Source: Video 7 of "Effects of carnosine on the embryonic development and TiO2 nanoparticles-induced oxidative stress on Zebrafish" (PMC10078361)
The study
The authors keep zebrafish (Danio rerio) embryos from the blastula stage in 24-well plates, one per well, at about 26 °C, in water with or without the dipeptide carnosine (0.1, 1, 10 or 20 mM, renewed every 24 h). They follow them to 96 hours post fertilization (hpf) in a fish embryo acute toxicity test. Other embryos and larvae in the study receive titanium dioxide nanoparticles.

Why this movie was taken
It is one of a set of ten, showing untreated embryos and each carnosine dose at 48 and 72 hpf. This one is labelled 10 mM carnosine, 48 hpf. It is a single colour view through a light microscope with a camera; no fluorescent marker or stain is described for this movie, so colours report no probe. No strain is stated. There is no clock or scale bar, and the frame interval is not given. The text 'clideo.com' is a video-editing watermark. Many frames are repeats (about 239 distinct of 946).

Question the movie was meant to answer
What are the form, heartbeat and any movement of an embryo kept in 10 mM carnosine at this stage, and is anything abnormal visible?

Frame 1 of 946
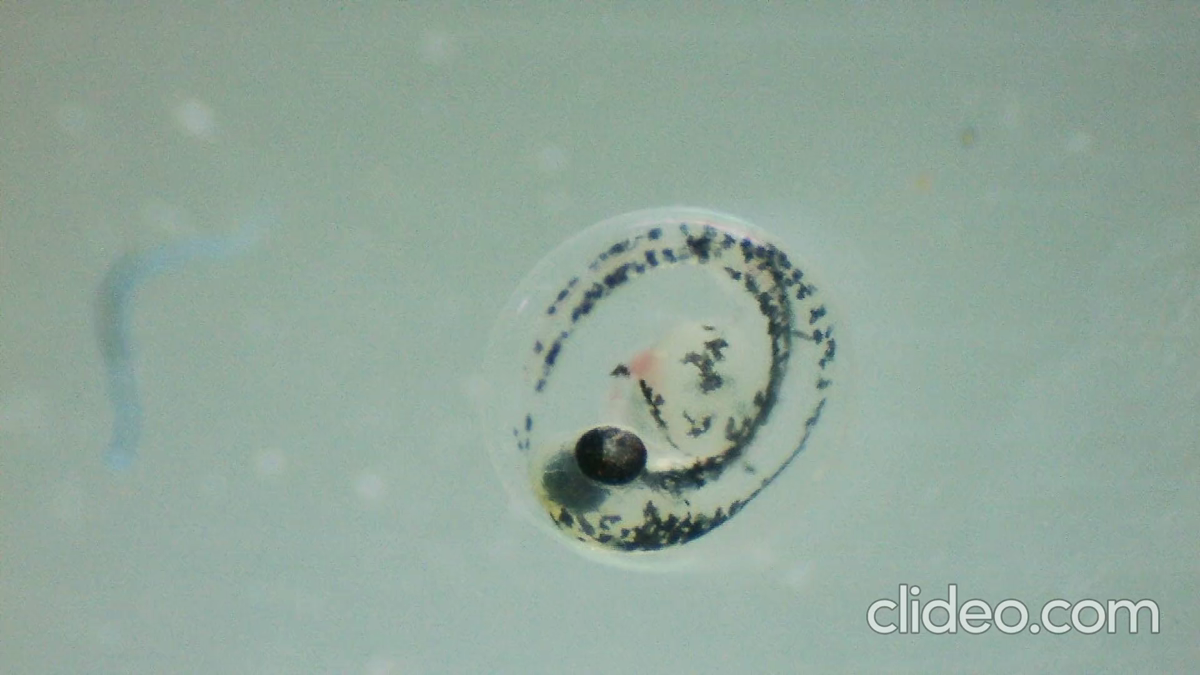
This zebrafish embryo is still inside its chorion, the transparent envelope it must rupture to hatch, and its trunk and tail curl around the yolk until the tail passes the head. The yolk feeds it, while the heart draws venous blood from over the yolk and pumps it toward the gill arches and body. At this age oxygen still enters mostly by diffusion, and spinal circuits can already drive bends of the trunk muscle. The experiment asks whether development in 10 mM carnosine leaves form, heartbeat and movement intact.

Neural crest-derived melanophores have filled with melanin and settled over the head, along the trunk and tail, and on the yolk. The near eye's pigment epithelium is densely melanised, and the other eye shows as a blurred dark mass beyond it. Together these indicate advanced pigmentation, at least compatible with the 48 hpf label. A haemoglobin-tinted patch at the front of the yolk, with a fainter streak toward the head, probably marks blood in the heart and its inflow. One still cannot show beating or flow. No gross malformation is obvious, but the curled posture hides subtle axis defects, and the pericardial border is too faint to exclude mild oedema. Without the matched control, no carnosine effect can be inferred.

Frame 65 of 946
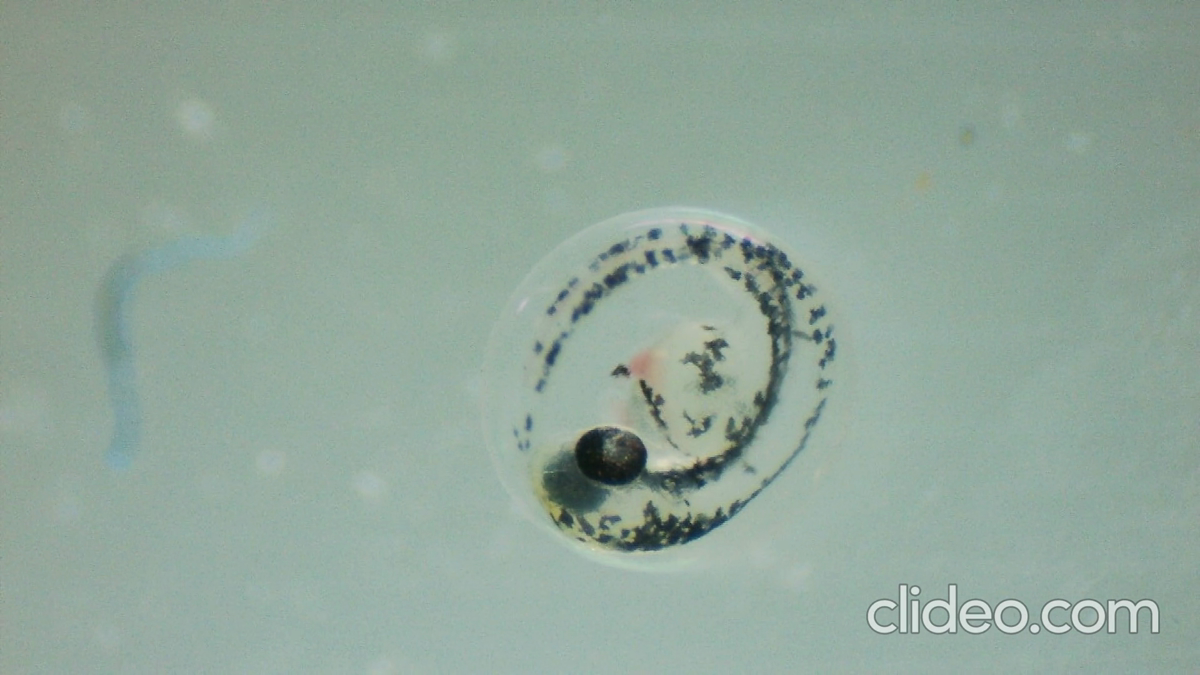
The heart is beating regularly while the trunk muscles stay quiet. The strong blood-tinted patch at the front of the yolk persists, but the paler streak between it and the eye is two pools that fill in turn: a narrow one nearer the yolk and a broader one beside the eye. Each time the yolk-side pool empties, the eye-side pool fills, and now blood lies beside the eye. The yolk melanophores and the eye hold still, so a shift of the whole embryo cannot explain this. About six beats pass, each lasting 10 to 11 frames with little variation. By 48 hpf the zebrafish heart has a venous atrium and an arterial ventricle [PMC7914448], so the yolk-side pool is probably atrial blood and the eye-side pool ventricular blood. Without a stated frame interval the period cannot be turned into beats per minute.

The tail keeps its curl, with no bend or twitch visible. That need not mean paralysis: in zebrafish, spontaneous coiling peaks around the first day and then declines, so unstimulated embryos of this age often rest. The melanophore pattern is unchanged, as expected over a brief interval.

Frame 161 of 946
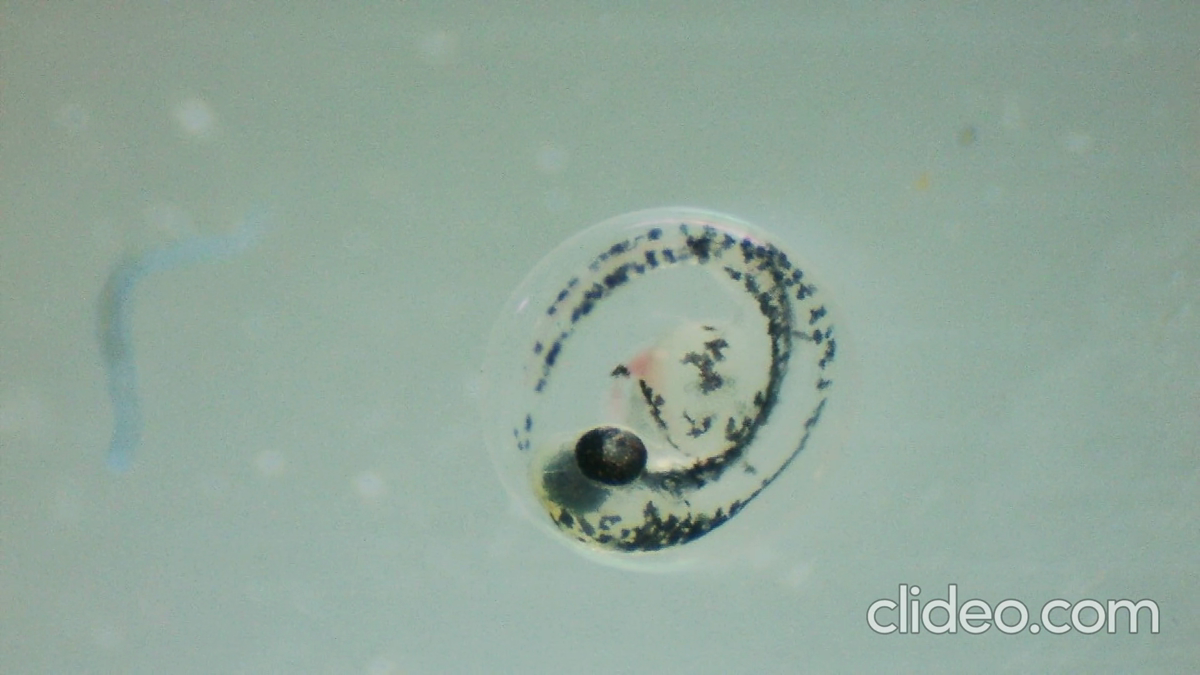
The heart keeps a steady rhythm, with its two chambers filling in alternation. Blood tints the yolk-side end of the streak, passes to the eye-side end as the first empties, and returns to the yolk side, about nine times in this interval at the same 10 to 11 frames per beat. It ends as a long, narrow column, the state in which the first chamber has filled and the second still holds some blood. The melanophores beside it stay put, so the embryo is not rolling. Taken in order, blood enters a chamber next to the yolk and is passed to one nearer the head, which fits atrium then ventricle. The chamber walls are not resolved, so stroke volume cannot be measured.

The patch on the yolk stays tinted throughout, as expected if venous return keeps refilling it, though blood cells cannot be followed. The trunk and tail muscles remain at rest, and the embryo has not hatched.

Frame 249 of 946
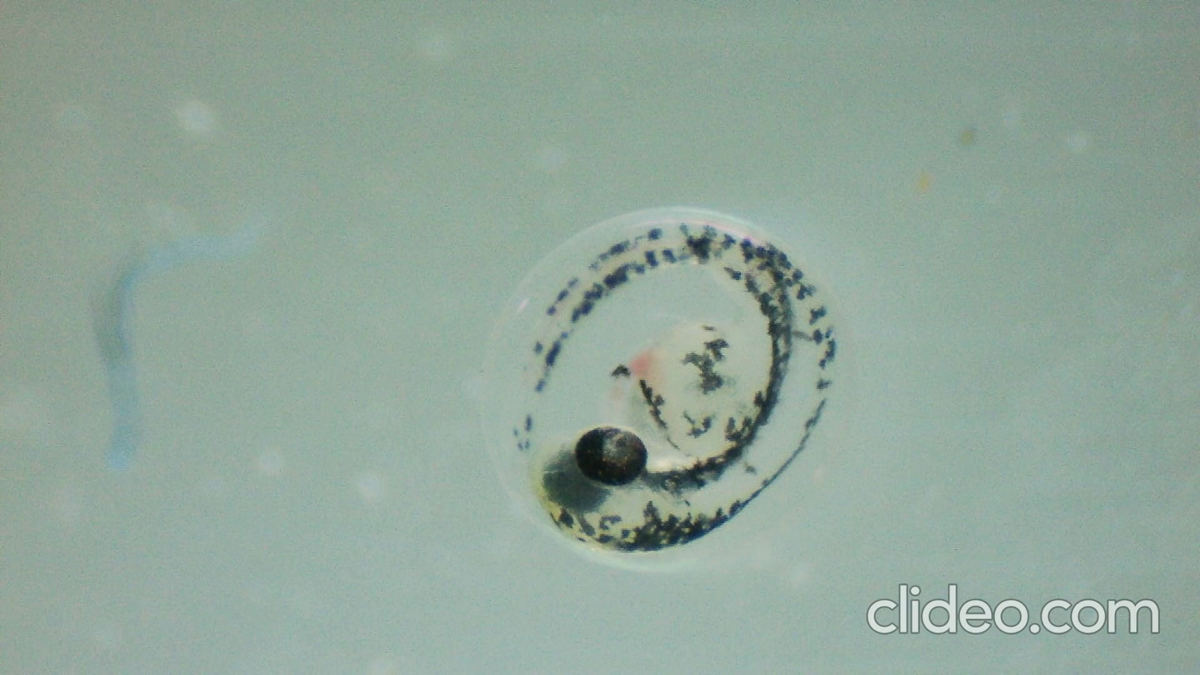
The heart keeps beating, with no visible arrest. The two pools of blood trade places about eight times: the yolk-side pool fills, empties as the eye-side pool fills, then fills again. The interval ends with blood on the yolk side and the eye-side chamber nearly empty, a filled atrium before it contracts if the chambers are assigned by position. The period stays close to 11 frames. Views now come only every two to four frames, so small irregularities between beats could be due to sampling, and stroke volume is unknown.

The dark melanophores at the edge of the yolk patch do not travel with the blood, so they probably lie in the overlying skin or yolk surface rather than on the heart wall. Trunk and tail muscles stay at rest. The beat continues without them because the zebrafish heart is myogenic, paced by cells at the venous pole of the atrium [PMC7914448]. Nothing newly abnormal appears.

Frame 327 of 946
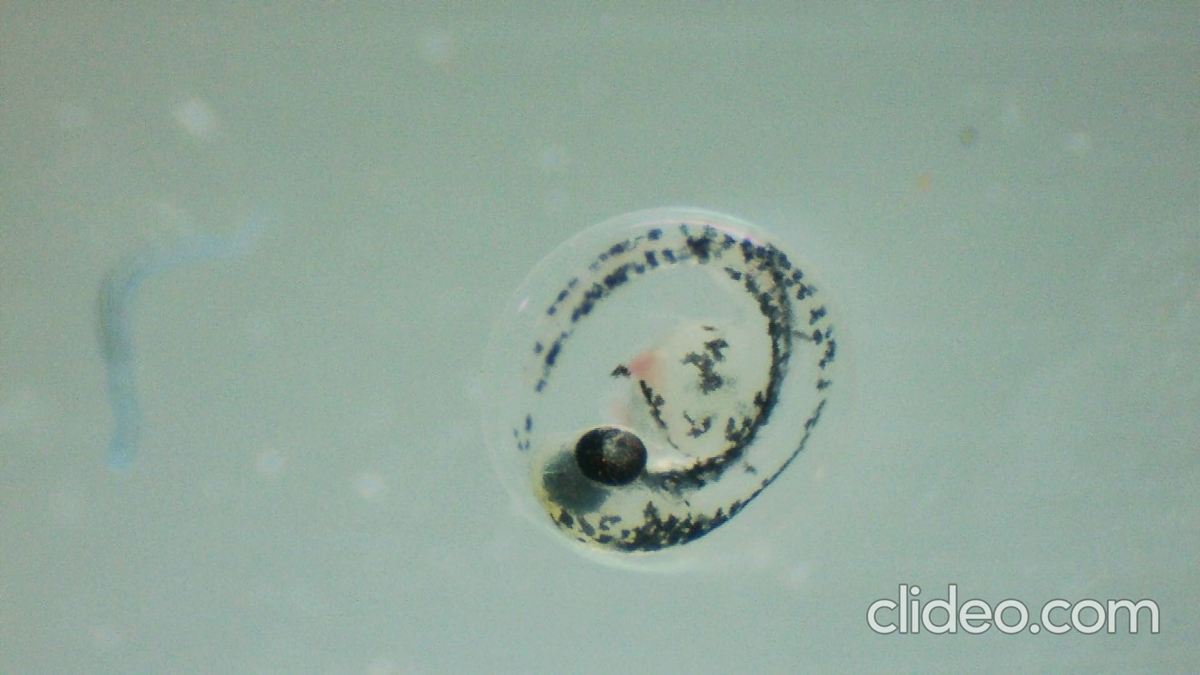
The heart goes on pumping, through about seven beats. At the start blood filled the yolk-side chamber; now that chamber has emptied and blood is gathered in a short, broad pool against the eye, while the patch on the yolk keeps its tint. By the chamber assignment made from position, the atrium has just contracted and the ventricle is full. The alternation in between keeps the earlier period, and no dropped beat is evident.

The rest of the embryo is unchanged: the tail keeps its curl, the trunk muscles show no twitch, and the melanophores stay in place. It also remains inside an intact chorion. That is not evidence of delay, because zebrafish usually hatch between about 48 and 72 hpf at 28.5 °C, and these embryos were kept cooler, at about 26 °C, which slows development.

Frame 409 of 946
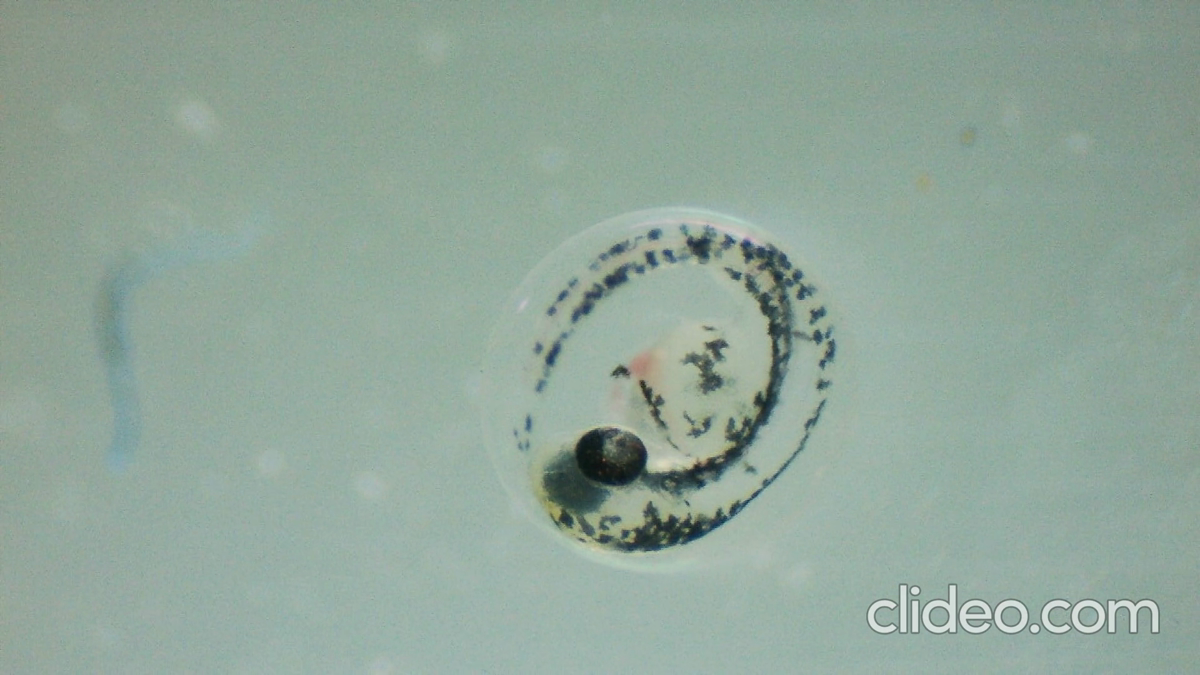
The heart goes on pumping through about eight more beats. The pool beside the eye has gone and blood again lies in the chamber next to the yolk, so by the positional assignment the ventricle has ejected and the atrium has refilled. The same exchange recurs through the interval, at an unchanged period of 10 to 11 frames, which argues for a stable rhythm.

The yolk patch keeps its tint and roughly its size. In zebrafish of this age, venous blood normally crosses the yolk in broad channels before entering the heart, so a steady tinted patch here is expected. Congestion behind a weakly pumping heart could look similar, but the patch does not visibly enlarge, and stroke volume cannot be judged.

The trunk and tail muscles again produce no visible bend, and the embryo stays curled in its intact chorion, with no new abnormality apparent.

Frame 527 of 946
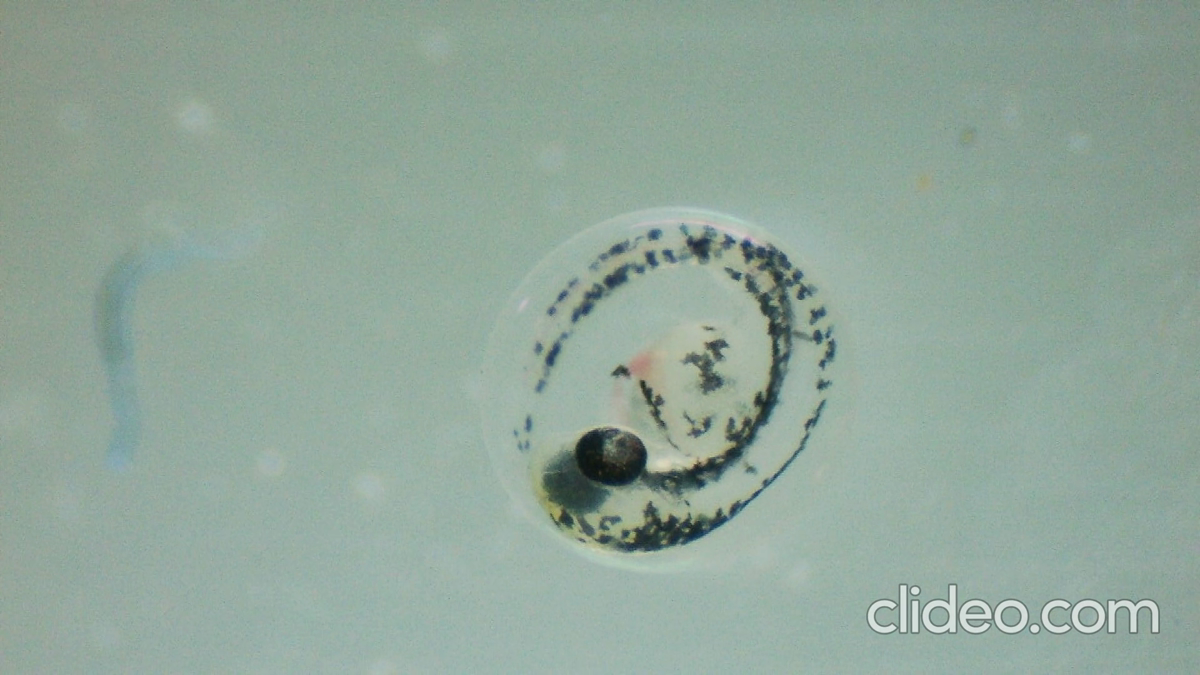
The heart keeps beating, with blood plainly changing places between its chambers. Just after the start it leaves the yolk-side chamber for the one beside the eye within four frames, and the two states then alternate repeatedly. Near the middle of the interval the views catch mostly half-filled chambers; because new views arrive about every half beat, this probably reflects the moment of sampling rather than a pause, and full swings return before the end. The beat period remains roughly 10 to 11 frames, or about eleven beats, but a single irregular beat could be missed. The yolk patch keeps its tint and extent, so blood is not visibly building up in front of the heart, although output cannot be judged from this.

The trunk and tail muscles produce no bend, and the tail still passes the head in the same curl. With no touch or other stimulus described, this continued rest says little about whether the motor circuits work, so normal motility is neither shown nor excluded. The chorion stays intact, and no new abnormality appears.

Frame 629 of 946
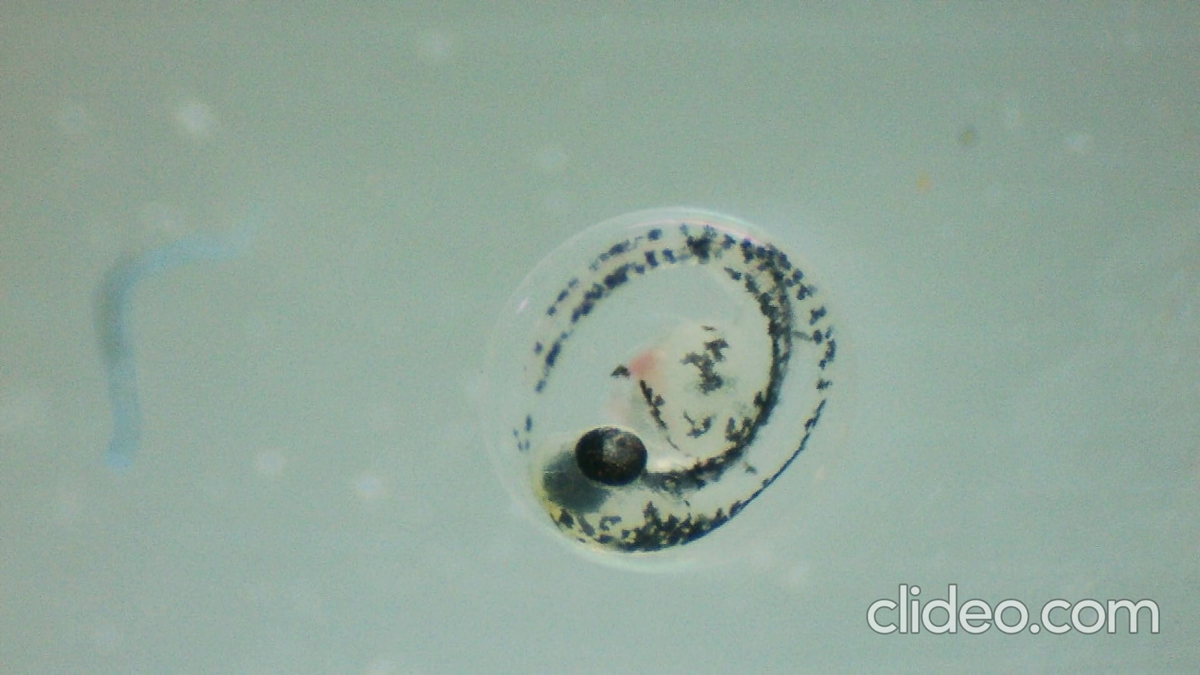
The heart still beats, while the rest of the embryo stays at rest. Blood shifts between the chamber next to the yolk and the one beside the eye in successive views, with the exchange still clearly visible, and ends mainly beside the eye with the yolk-side chamber partly emptied. Views now come only about every six frames, fewer than two per beat, so beats cannot be counted one by one; the alternation fits the same period as before.

A heartbeat is one of the four signs checked in a fish embryo toxicity test, and here it is present. The tissues remain translucent rather than coagulated, and the tail has separated from the yolk and extends past the head, so those two lethal signs are also absent. Somite boundaries are not resolved, so somite formation cannot be checked directly. The trunk muscles produce no visible bend, and the chorion stays closed. This argues against gross lethality in this one embryo, but says nothing about subtler effects of carnosine.

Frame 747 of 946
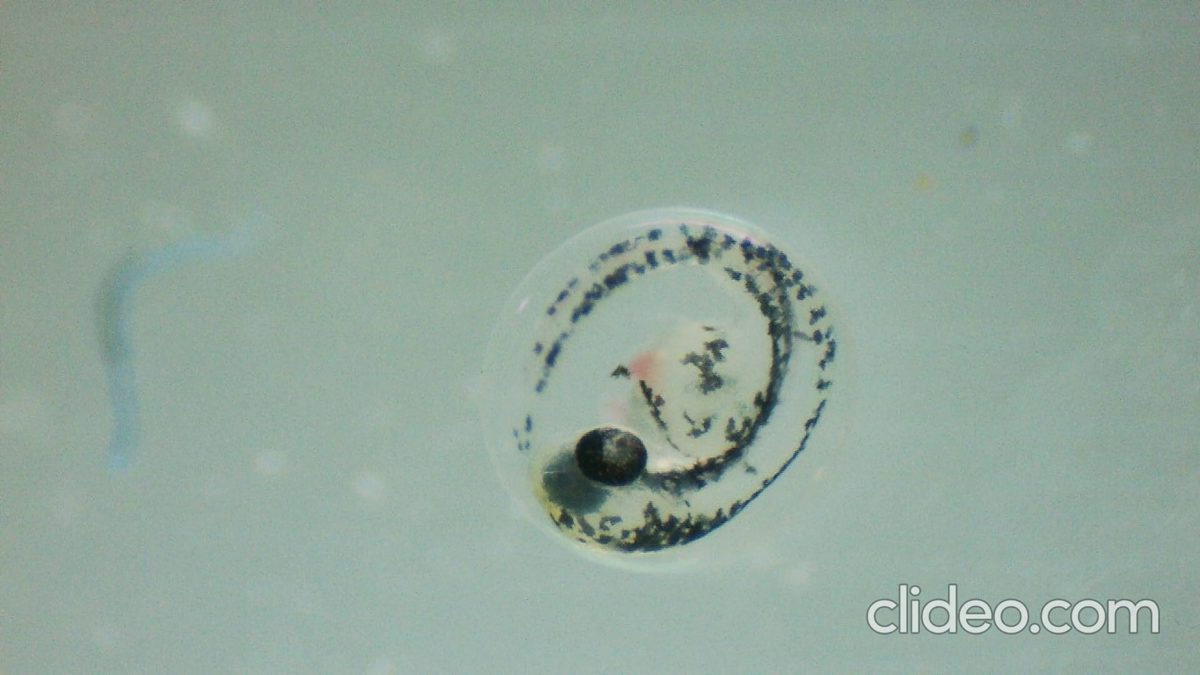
The heart keeps beating, and its trunk and tail neighbours stay at rest in the closed chorion. Blood moves from beside the eye to the yolk-side chamber and back several times; at the end the yolk-side chamber is empty and blood lies only against the eye, as after an atrial contraction.

Views are about seven frames apart, roughly two-thirds of a beat, so consecutive views skip through the cycle and the beat looks slower and less regular than it is. The changes still fit the earlier period, which makes a pause or marked slowing unlikely. The retained tint on the yolk gives no sign of marked pooling or loss of blood. No new abnormality appears.

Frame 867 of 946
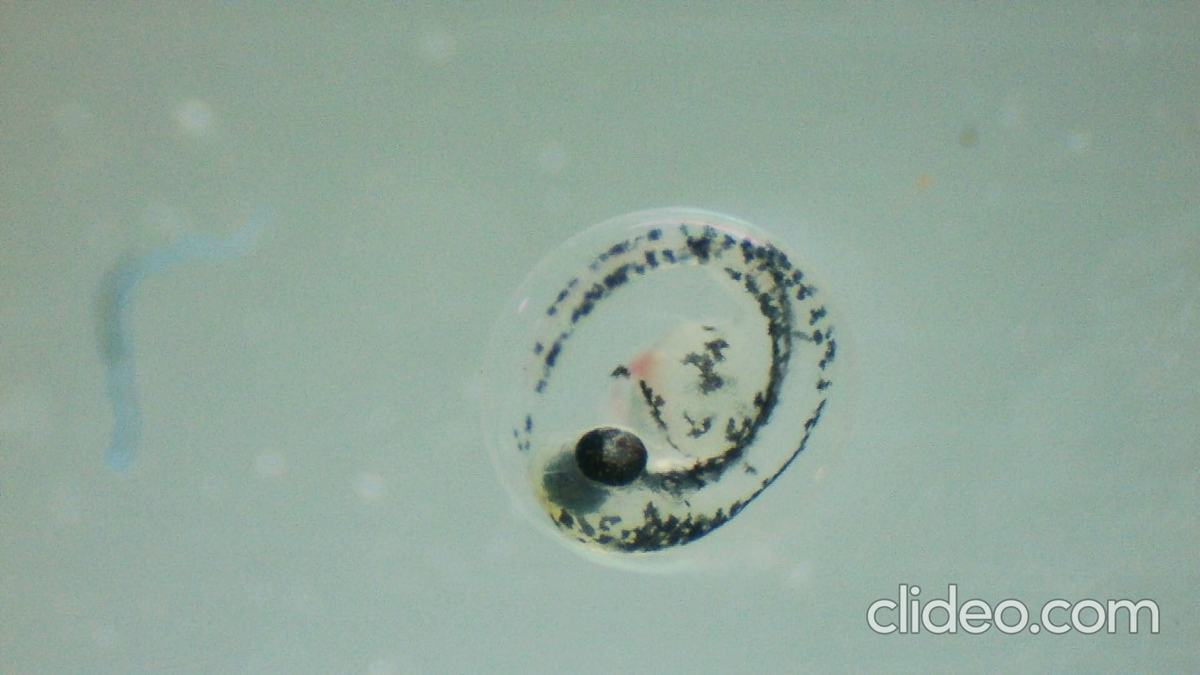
The heart is still beating at the same rhythm. Blood starts beside the eye, fills the yolk-side chamber, returns to the eye side, and repeats this, ending as a column along both chambers, probably caught midway through the transfer. The melanophores on either side hold still, so the blood-filled heart itself is changing rather than the whole embryo shifting. Views are eight frames apart, so intervening phases are skipped.

The patch on the yolk probably lies upstream of the atrium rather than forming part of it. It keeps most of its tint at every phase. Its deeper, yolk-side part pulses faintly with the beat, deepening as the yolk-side chamber empties and fading as that chamber refills. That is what venous blood would do if it built up while the atrium contracts and drained inward while it relaxes.

Trunk and tail muscles stay at rest in the closed chorion, with no new abnormality visible.

